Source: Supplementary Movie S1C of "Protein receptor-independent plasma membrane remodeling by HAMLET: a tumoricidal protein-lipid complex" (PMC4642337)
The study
HAMLET is a complex of partially unfolded human alpha-lactalbumin and oleic acid that kills tumour cells. The authors add it to artificial lipid vesicles and to cells and examine how membranes respond.

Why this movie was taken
It is one of three movies (S1A-C) of giant unilamellar vesicles given HAMLET. There are no cells. The vesicles are synthetic, made of the single phospholipid POPC, filled with 300 mM sucrose in an osmotically balanced glucose bath, and contain no protein or cytosol of their own. Red is most likely the lipid dye Rho-DOPE (1-2 mol%), which marks membrane; HAMLET itself is not labelled in this type of experiment. Single-panel spinning disk confocal view of many vesicles. The text gives 30-200 µM HAMLET for these experiments; the exact dose here is not stated. The printed clock runs from 00:00:43 to 00:01:16, read as h:min:s, about 0.1 s per frame; its zero point is not stated. The scale bar length is not given for this movie.

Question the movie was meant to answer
Does HAMLET change the vesicles, and if so how, when and in which of them?

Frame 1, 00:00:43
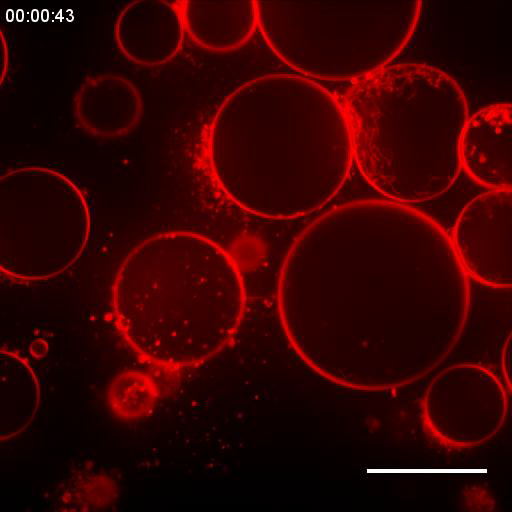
Each giant vesicle is a single-lipid membrane model: a fluid POPC bilayer enclosing sucrose, with no cytoskeleton, proteins or energy supply to reshape or repair it. Its shape depends on membrane area, enclosed volume and any imbalance between the two leaflets. A bilayer stretches only a few percent before rupturing and holds sucrose well, so with matched osmolarity an undisturbed vesicle should stay closed and stable. HAMLET, added from outside, could insert its protein or oleic acid into the bilayer, altering area, curvature or permeability. The dye, probably Rho-DOPE, reports where the lipid goes, not where HAMLET binds.

The population is already mixed. Most vesicles, including the largest complete one, are intact and nearly spherical, with smooth outlines and mostly clear interiors, as expected of closed membranes with little visible slack. Their upper-right neighbour is softer in outline, indented where others press on it, and holds a mesh of membrane threads along its inner side; it probably has spare area stored as inward tubules. The small vesicle beside it contains lipid-rich bodies, and others carry membrane particles on or around their surfaces. Because the clock's zero is unknown, these structures could be early HAMLET effects or leftovers from vesicle preparation; one frame cannot separate them.

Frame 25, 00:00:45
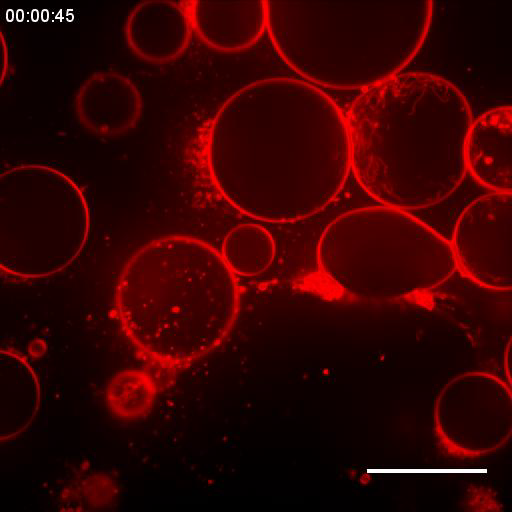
The largest complete vesicle has ruptured: its bilayer stays intact until clock 00:00:44, then the whole side away from its neighbours opens within about 0.2 s. The hole's rim retracts toward the vesicles it touches, and particles drift out through the gap, consistent with sucrose solution escaping. Dye-labelled lipid piles up in thick clumps along the rim as the remaining smooth membrane shrinks over about a second, so lipid is probably being gathered into folds or tubules rather than dispersing. The remnant is now a small oval; a faint lower boundary suggests the hole is narrowing, but resealing is not certain.

In other work, pores opened electrically in neutral POPC vesicles reseal fully, whereas adding charged lipid lowers edge tension so that bilayer turns into tubules at the pore rim (PMC8188222). HAMLET's oleic acid could have a similar effect here, though osmotic or contact stress remain possible. The earlier smooth, round outline therefore did not mean this vesicle was stable. The other vesicles survive, and the thread-filled neighbour becomes rounder, probably because pressure on it was relieved. The particle-studded vesicle's outline narrows by about 7%, beginning before the rupture, through shrinkage or a focal shift.

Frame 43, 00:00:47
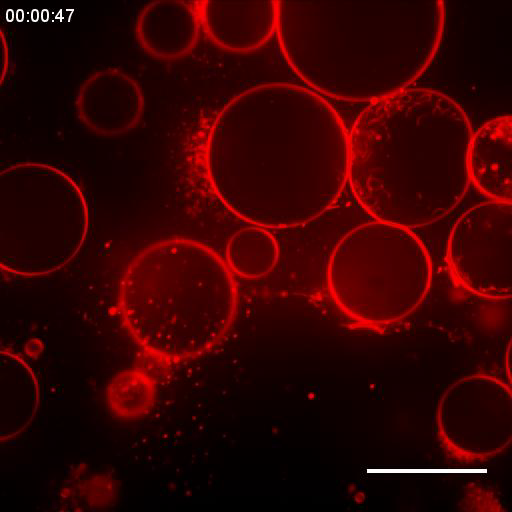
The ruptured vesicle has resealed, resolving the earlier uncertainty. Its two rim clumps meet beneath the remnant within about 0.3 s, completing a continuous outline in this plane. Over the next second it loses its pointed contact with the right-hand neighbour, separates and rounds up, as a fluid bilayer does when tension and adhesion rebalance around a closed volume. Line tension along the open edge probably drove closure, so any HAMLET-induced weakening did not prevent healing.

The clumped lipid does not visibly re-enlarge the vesicle. The clumps thin and break into strands and particles, leaving a flattened patch underneath, so much of the lost membrane was probably shed, though some may have left the focal plane. The lumen looks slightly brighter, perhaps from out-of-focus membrane of the smaller vesicle.

Neighbouring vesicles survive and shift into the freed space. The thread-filled vesicle keeps its size, but its threads now appear as shorter curls and dots; this could be remodelling or movement through focus.

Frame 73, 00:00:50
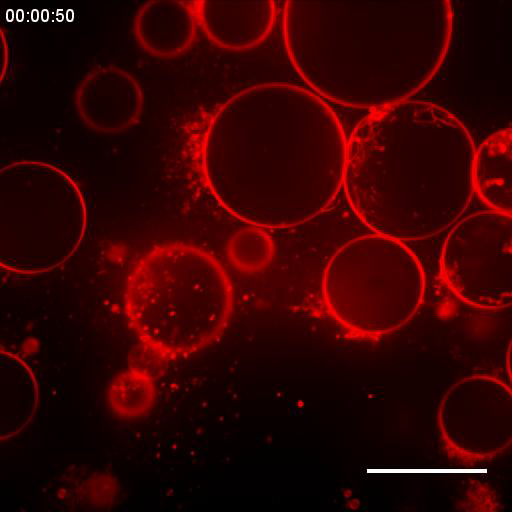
The resealed vesicle stays closed but is not quite stable. Over about three seconds its outline remains continuous, round and sharp, so there is no bulk leak, yet its diameter already falls by about 2%, probably through slow leakage. In other work, vesicles with lowered edge tension can stay permeable after a pore closes (PMC8188222). The flattened lipid patch beneath it contracts into a compact, granular cap that stays attached. This excess membrane has therefore not been reabsorbed, which fits lipid locked into folds, tubules or small vesicles.

No other vesicle ruptures. The upper-right group settles gradually into the freed space. The thread-filled vesicle moves with it and keeps roughly its size, while its threads now form longer curls and loops along the upper and left inner membrane. Flexible tubules drifting and bending would explain this; it also makes permanent fragmentation of the earlier mesh less likely, though movement through focus still contributes.

The particle-studded vesicle narrows by a further 10%, about a fifth in all since the start, and granular lipid begins to appear along one flank. Its rim also broadens, as does that of the small vesicle beneath the large central one, which narrows by about a fifth. Both could be shrinking, leaving the focal plane, or both.

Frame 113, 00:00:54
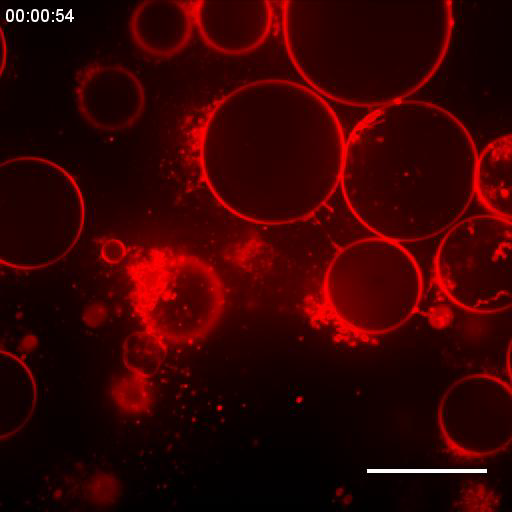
The vesicles now lose smooth membrane in two ways. The small vesicle beneath the large central one collapses abruptly: its blurred ring is replaced within about 0.1 s, during clock 00:00:51, by a lipid clump that then loosens, with no resealed remnant visible. The particle-studded vesicle changes gradually: over about three seconds a dense granular lipid mass builds on one side while its round outline narrows by another fifth. Lipid accumulating as the outline narrows favours real membrane loss over a focal shift alone, although its blurred edge prevents exact measurement. To shrink and stay round, it must lose volume, probably through leaks or brief pores, while surplus bilayer folds into tubules or small vesicles. HAMLET insertion could drive both.

The resealed vesicle's cap spreads into a larger granular cluster as its sharp outline narrows by about 3%, so its repair was not a stable endpoint. Short outward threads appear on the large central vesicle. The thread-filled vesicle loses most visible inner threads and enlarges by about 1%, perhaps reabsorbing some, though they may have left focus. Several other vesicles remain smooth, so susceptibility or exposure probably varies.

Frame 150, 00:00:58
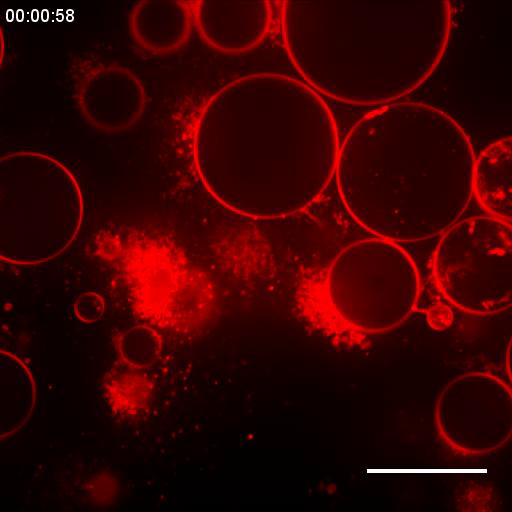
Gradual conversion of smooth bilayer into folded lipid now dominates; no vesicle ruptures. The particle-studded vesicle is furthest along: its granular mass expands steadily while its rim fades and contracts, leaving little recognisable lumen, although focus and overlying lipid obscure whether it is still closed. The tiny vesicle beside it also loses its clear ring to a granular cluster.

The resealed vesicle gives cleaner evidence. Its outline stays sharp and round but narrows by 3-4% as its one-sided cap thickens, so it is probably leaking contents while surplus bilayer feeds attached tubules or small vesicles. HAMLET insertion could drive both, but without labelled HAMLET or an untreated control this remains inference. The earlier collapse's debris spreads into a diffuse cloud without re-forming a vesicle.

The large central vesicle keeps its diameter despite its outer particles and short threads, so surface decoration need not mean rapid loss. The thread-filled vesicle has stopped widening and retains mainly a compact inner patch, so its disappearing threads are not adding measurable area to its outline.

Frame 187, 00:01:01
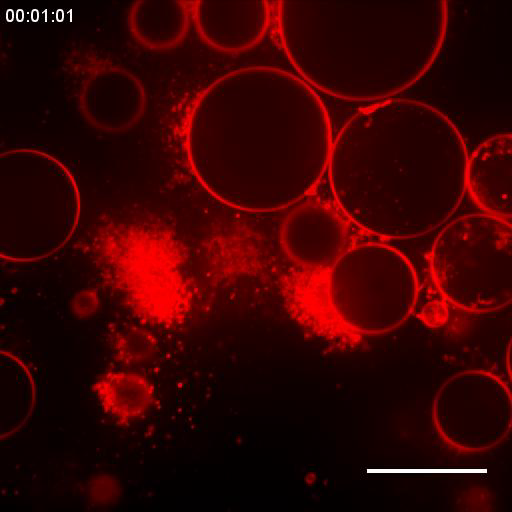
The resealed vesicle keeps shrinking without rupturing: its outline stays sharp and round but narrows by another 2-3% while its granular cap persists, consistent with slow leakage and storage of surplus bilayer in attached folds or tubules. The particle-studded vesicle loses the last of its recognisable rim within about a second, leaving a shaggy lipid mass. Conversion of its smooth membrane now looks nearly complete, although a closed remnant could lie outside this plane.

The vesicle appearing beside the resealed one is probably not newly formed. It shows first as a faint disc, then as a widening ring, as expected of an existing sphere moving through the focal plane. Focus also limits the small vesicles: one granular cluster now reveals a dark centre, so heavy lipid decoration can surround a remaining lumen, while two nearby rings blur and look smaller.

The large central and thread-filled vesicles hold their diameters, so neither is being drawn into the conversion beside them.

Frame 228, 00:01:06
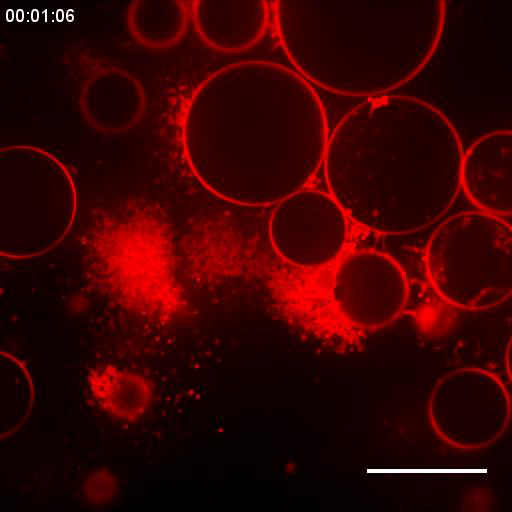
The resealed vesicle now loses smooth membrane faster: its diameter falls by about 15%, against 2-3% in the previous interval, without a visible tear. If focus contributes little, that is over a quarter of its area and more than a third of its volume. Contents are therefore probably escaping through small or transient defects while bilayer passes into the attached granular cap, which broadens as the vesicle shrinks. HAMLET accumulation could drive this, though its slightly softer rim allows some focal shift.

The vesicle beside it sharpens, then stops widening by about clock 00:01:04, supporting the earlier reading of a sphere moving into focus. The small ringed vesicle tethered to its other side becomes a lumenless bright clump, by collapse or defocus, as a separate, larger out-of-focus vesicle drifts against it and overlaps it. In the decorated small vesicle further away, lipid gathers on one side of a clearer lumen. The particle-studded vesicle's remains loosen and spread, with no vesicle re-forming.

The large central and thread-filled vesicles again hold their diameters, so the response remains strikingly uneven.

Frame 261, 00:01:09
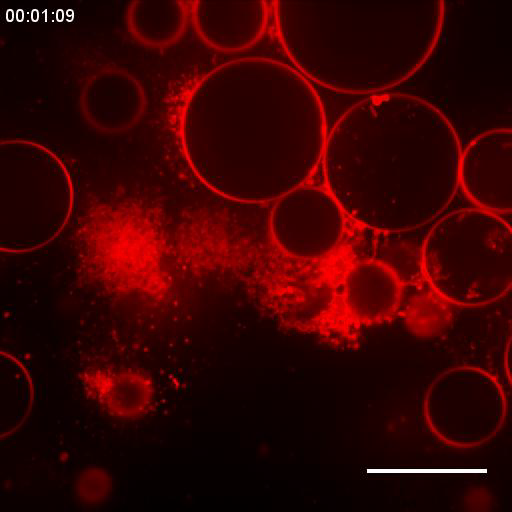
The resealed vesicle is now losing smooth membrane fastest of the visible vesicles: its diameter falls by a further fifth or more, steadily through the interval, with no open tear. Taken at face value, that is about 40% of its area and half its volume. Its contents probably escape through small or transient pores while bilayer moves into the cap, but its thicker, softer rim means focus may exaggerate the loss. Thin lipid threads span the gap it leaves, consistent with tethers to its neighbours.

The cap loosens into a mesh with a growing dark hollow, probably a small lumen or fluid-filled gap. The neighbouring vesicle narrows by about 5%, but its rim broadens at the same time, so focal drift is at least as likely as early shrinkage.

The faint disc now seen where the small bright clump lay is probably the larger vesicle that drifted over it, coming nearer to focus. The clump itself fades within it, so whether that small vesicle collapsed or merely left the plane cannot be told.

The large central and thread-filled vesicles still hold their size, so shrinkage is not field-wide.

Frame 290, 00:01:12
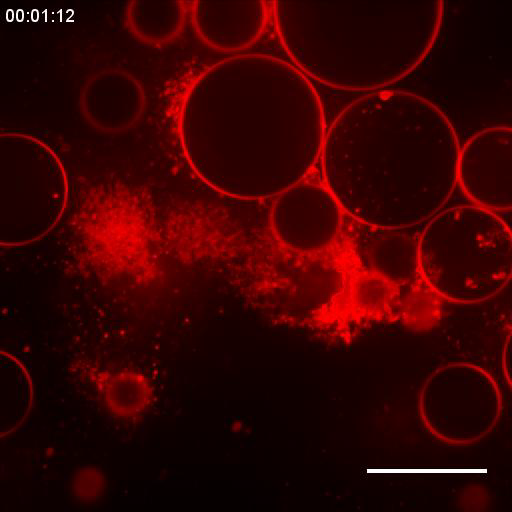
The resealed vesicle is nearing the end of its conversion from smooth bilayer into folded lipid. Its outline narrows progressively by roughly another third, with no open tear, and by the end its lumen is a small, dim patch almost buried in bright, granular membrane. Leakage through small defects, with surplus bilayer passing into tubules or small vesicles, would explain this. Its rim is now so blurred and overlaid that neither the exact loss nor whether it is still closed can be judged.

The hollow beside it widens as the mesh on its far side thins and lipid thickens next to the shrinking vesicle. It has no smooth rim, so a fluid-filled gap now looks likelier than a new lumen. The vesicle above narrows by a further 4% or so, but its rim has become about twice as broad as when it was sharpest, which fits a sphere drifting out of focus and leaves early shrinkage unproven. The faint ring emerging behind the tethers is probably a vesicle entering focus.

The small decorated vesicle keeps its size as its lipid clump loosens into particles, so decoration can disperse without collapse. The large central and thread-filled vesicles remain essentially unchanged in diameter.

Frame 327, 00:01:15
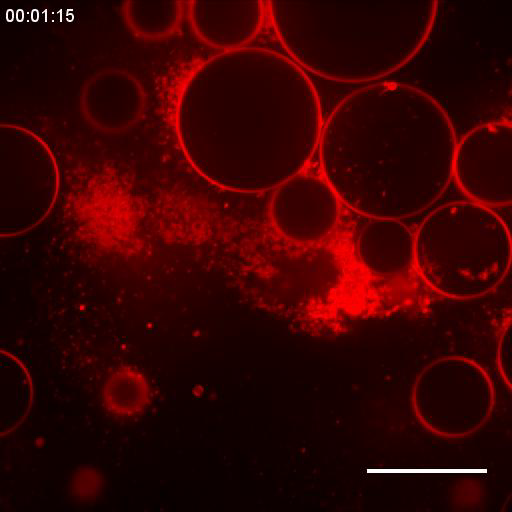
The resealed vesicle completes its visible conversion from smooth bilayer to aggregated lipid. Its remaining dim lumen fades within about a second, by clock 00:01:13, with no burst or retracting rim, and the granular mass then compacts where it stood. Leakage with bilayer folding into tubules or small vesicles still fits best, though a closed remnant could be hidden or out of plane. The adjoining hollow persists without a smooth rim, supporting a fluid-filled gap.

The faint disc beside it breaks up more gradually, over about two seconds, into granular lipid. This vesicle, previously out of focus, may be undergoing the same conversion, although its decorated surface could simply be crossing the focal plane.

The vesicle behind the former tethers sharpens into a closed ring without clear growth, consistent with it entering focus. The vesicle above narrows by only 2-3%, near measurement error. The small decorated vesicle sheds most of its remaining clump and ends as a nearly bare closed ring, so lipid decoration does not commit a vesicle to conversion. The large central and thread-filled vesicles hold their size to within about 1%, so susceptibility or local exposure still differs.

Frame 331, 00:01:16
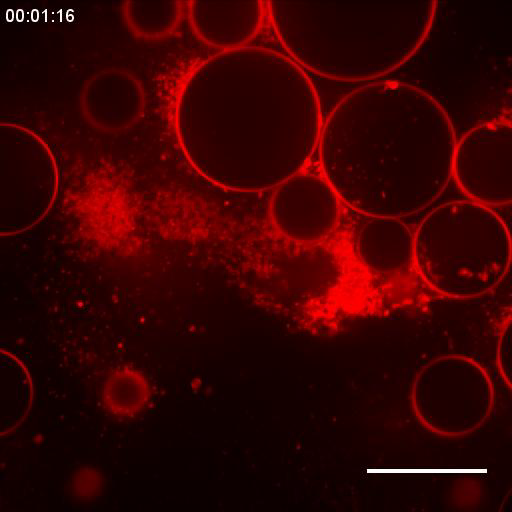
The lipid system barely changes over these last 0.4 s or so, and no vesicle ruptures, shrinks measurably or re-forms. The converted vesicle's dense granular mass stays in place against its neighbours, and the hollow beside it still lacks a smooth rim. Loose particles, the lipid clouds and the surviving vesicles shift only slightly and together, as expected of slow drift of the whole field. With no proteins or energy supply, the lipid has no active means of rebuilding a large vesicle.

The large central, thread-filled and small decorated vesicles hold their size. The movie therefore ends with a divided population: some vesicles have lost their smooth bilayer by rupture or gradual conversion, while others remain closed spheres in this plane. Uneven local HAMLET exposure, membrane tension or lamellarity could explain this, but without labelled HAMLET or an untreated control, neither the cause nor HAMLET's role is settled here.

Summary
These vesicles are closed, fluid POPC bilayers with no machinery for repair, so tension, leakage and spare membrane area determine their fate. At 00:00:44 the largest complete vesicle ruptures, opening within about 0.2 s. Its lipid clumps along the retracting rim, and by 00:00:47 it has resealed at about half its original diameter. At 00:00:51 a smaller vesicle collapses within about 0.1 s, leaving no visible remnant.

Slower conversion then dominates. The particle-studded vesicle narrows from the first frames, gathers granular lipid from about 00:00:50 and is a granular mass by 00:01:01. The resealed vesicle stays round while narrowing, by under 1% per second at first and faster after 00:01:01, as its attached lipid cap grows and later loosens into a mesh. Its lumen disappears by about 00:01:13. The likely mechanism is leakage through small or brief pores, with surplus bilayer passing into tubules, folds or small vesicles.

The large central vesicle keeps its diameter throughout. The thread-filled vesicle rounds up and loses most visible inner threads. One small decorated vesicle sheds its lipid clump and stays closed, and several others remain smooth.

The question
The movie answers partly. Some vesicles clearly change. One ruptures and reseals (00:00:44 to 00:00:47), another collapses (00:00:51), and at least two, the particle-studded and resealed vesicles, turn into granular lipid (complete by 00:01:01 and about 00:01:13). The large central, thread-filled and several peripheral vesicles remain closed in this plane at 00:01:16, so the response is uneven and staggered. Companion movie S1A shows a similar sequence: a large vesicle loses about half its diameter, then shrinks into a granular halo while a neighbour stays intact.

The movie does not establish that HAMLET is the cause, because it has no untreated control and HAMLET is unlabelled. In other work, egg phosphatidylcholine vesicles kept their shape for an hour without HAMLET and changed shape with it, yet HAMLET at neutral pH leaked negatively charged vesicles and not these uncharged ones (PMC2826418), so leakage from pure POPC cannot be taken for granted. The clock's unknown zero prevents timing from HAMLET addition. Threads and particles already present at 00:00:43 could be early effects or preparation leftovers. Focal shifts also contribute to the narrowing of vesicles whose rims blur, including the particle-studded one; the resealed vesicle's rim stays sharp until 00:01:01, so its early shrinkage is the most secure.

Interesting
1. The resealed vesicle loses roughly 70% of its apparent area on rupturing, then shrinks further. Neutral POPC vesicles normally reseal fully, while charged lipid lowers edge tension and causes partial bursting into tubules (PMC8188222); HAMLET's oleic acid might act similarly. The loss is clear, the cause uncertain. Electroporating vesicles with and without HAMLET, or with oleate alone, would compare pore lifetime and area loss.

2. Its later shrinkage speeds up beside a one-sided cap. The cap might be a growing sink for bilayer, coupled to leakage. I am moderately confident in the acceleration, though defocus may exaggerate it, and unsure of the coupling. Z-stacks with a soluble lumen dye would track membrane area and leakage together.

3. The thread-filled vesicle survives as its inner threads disappear and it rounds up. Stored membrane might buffer tension, but threads leaving focus could look the same, and its outline stops widening by 00:00:54, so confidence is low. Preparing vesicles with and without spare area by osmotic deflation, then comparing survival in HAMLET, would test this.

